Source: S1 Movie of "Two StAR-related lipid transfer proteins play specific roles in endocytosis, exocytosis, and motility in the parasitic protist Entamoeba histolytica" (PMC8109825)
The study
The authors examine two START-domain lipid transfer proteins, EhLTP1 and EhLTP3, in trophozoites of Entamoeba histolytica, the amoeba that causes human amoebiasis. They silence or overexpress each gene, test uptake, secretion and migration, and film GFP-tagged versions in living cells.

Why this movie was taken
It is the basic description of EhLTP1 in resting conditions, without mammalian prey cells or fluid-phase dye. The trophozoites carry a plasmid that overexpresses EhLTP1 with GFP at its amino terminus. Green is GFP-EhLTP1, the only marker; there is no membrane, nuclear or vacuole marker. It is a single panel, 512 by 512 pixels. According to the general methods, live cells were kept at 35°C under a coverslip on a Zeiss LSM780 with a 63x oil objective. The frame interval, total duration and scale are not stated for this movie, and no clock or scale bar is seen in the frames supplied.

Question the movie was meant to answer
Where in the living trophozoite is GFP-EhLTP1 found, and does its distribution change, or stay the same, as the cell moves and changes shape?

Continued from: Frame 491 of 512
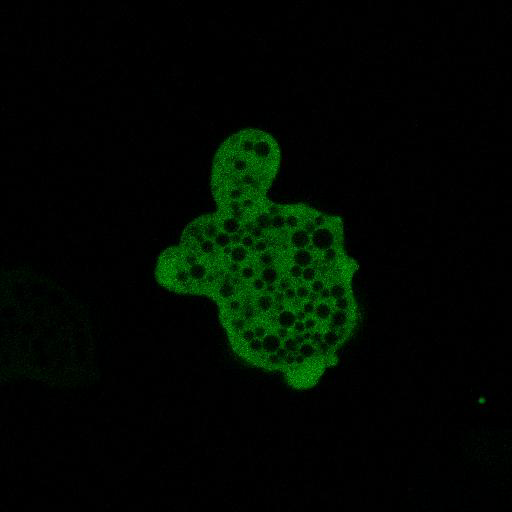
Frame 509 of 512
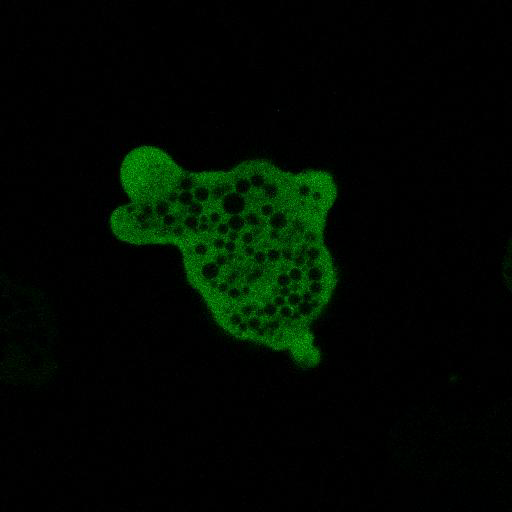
The bright trophozoite abandons its narrow-necked pseudopod and builds a new front to one side. Two clear blebs first swell from either side of the neck, and the pseudopod sinks between them to a low dome as its vacuoles move back or leave focus. The older arm shrivels to a jagged stub and smooths away, as expected of cortical contraction. A further bleb then shoots out as a clear finger. Vacuoles fill the finger, but a large, round, vacuole-free bleb balloons beside it, probably where the cortex gave way again. The opposite front bleb becomes an angular corner holding a few small vacuoles. The rear bleb narrows to a pinched, lobed knob, consistent with a contracting uroid.

GFP-EhLTP1 is bright in the clear finger, dims there as vacuoles enter, and is bright again in the new bleb, with no membrane rim. Brightness therefore follows organelle-free cytosol; repeated turning leaves the distribution essentially unchanged, although a small membrane-bound pool could remain hidden.

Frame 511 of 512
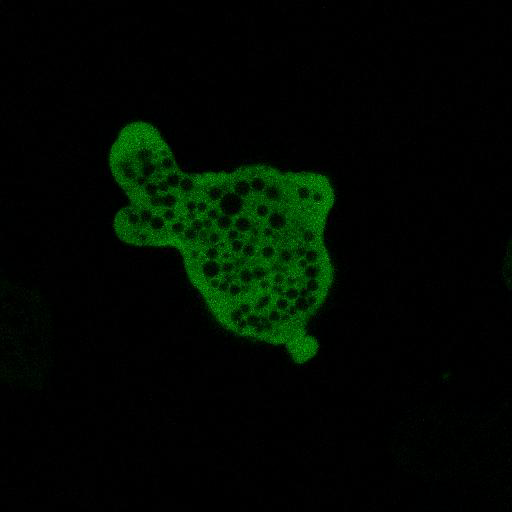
The bright trophozoite turns its ballooning bleb into a granular pseudopod. Vacuoles stream into the bleb's base within one frame and are past its midpoint by the next, while the round lobe lengthens outward and keeps only a clear cap at its tip. Rear contraction probably pushes granular cytoplasm through the wide neck once little cortex remains there to hold it back. The finger beside it stalls and draws back slightly even as vacuoles reach its tip, so pressure is now probably relieved mainly through the new pseudopod. The old dome flattens and the rear knob moves a little closer to the body on a narrow neck, consistent with a contracting uroid.

GFP-EhLTP1 dims where vacuoles enter and stays brighter in the cap and rear knob, without a rim on the cell edge or the large compartment. To the end, its distribution fits a diffuse, vacuole-excluded cytosolic pool that follows cell shape passively, although a small membrane-bound fraction could remain hidden.

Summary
Entamoeba trophozoites crawl by repeatedly replacing unstable fronts. Contractile pressure probably lifts membrane from weak cortex: clear cytosol enters first, then vacuoles as cortical restraint loosens. In other work, these amoebae explore by pseudorandom blebbing before pseudopods grow (PMC10217974). GFP-EhLTP1 follows the cytosol and is excluded from vacuoles. Times are frame numbers, since no interval is given.

By frame 65 the bright cell had withdrawn its lobe beside a neighbour, lost a first pseudopod at the opposite end and led with another there. By 173 blebs bulged at front and rear; by 215 a bleb beside a retracted flank stub had become the front, against a second trophozoite. By 281 it had turned, again through a fresh bleb beside a stalled lobe, and it neared a dim neighbour by 317. At 319 the view held other cells, including a very bright one with the same pattern. A cell re-entering at 321, probably the original, moved past a faint neighbour by 387, which reversed direction. From 419 to 509 the bright cell repeatedly abandoned fronts and blebbed at its rear. By 511 vacuoles had entered a ballooning bleb, leaving a clear cap.

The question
GFP-EhLTP1 is found throughout the cytosol and is excluded from vacuoles, with no distinct rim on the cell edge or internal compartments. This pattern persists through extension, retraction, turning and close contact (frames 1, 215, 421, 511), and at very different expression levels (319). Signal does vary locally: vacuole-free lobes look brighter, including rear ones (419, 491), and dim as vacuoles enter (317, 511). Clear protrusions are typically about 1.4 times as bright as cytosol between vacuoles, and about the same ratio is found in the companion movie of free GFP. This favours missing organelles over front recruitment. Two stepwise brightenings (271–274 and 413–416) affect all cells together and are probably imaging changes.

The movie answers clearly for the visible bulk pool, but only partly overall. Without membrane, nuclear or volume markers, and with overexpressed protein, it cannot exclude a small or transient membrane-bound pool, nuclear entry or modest enrichment, since the brightest blebs exceed the few seen in the free GFP control. Nor does it test recruitment triggered by prey.

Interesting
1. Vacuole inflow does not secure a front. Vacuole-filled pseudopods shrank or stalled by 20, 204, 281 and 451, so the winner may depend on cortical repair and pressure elsewhere. I am confident of the retractions but unsure of the cause. Imaging actin, myosin II and membrane, with myosin inhibition or local cortical ablation, would test it.

2. New blebs often open beside a stalled or retracted protrusion rather than at its tip (74, 205, 271, 475), and the rear blebs too (173, 419, 491). Cortex at the base of an old bleb may stay weakly attached, while the repaired tip resists, and the uroid may act as a pressure outlet. The positions are clear; cortical weakness is a guess. Mapping bleb sites against actin recovery, and aspirating rear and front with a micropipette, would test it.

3. Large compartments differ in darkness: some are as dark as vacuoles, others greyer (217, 319, 451). A grey one could be a nucleus admitting some GFP-EhLTP1, or an out-of-focus vacuole: one grey disc darkened as it was carried forward (289–311). My confidence is low. A live DNA dye, a vacuole marker and z-stacks, compared with free GFP, would separate these, and photobleaching would test exchange.

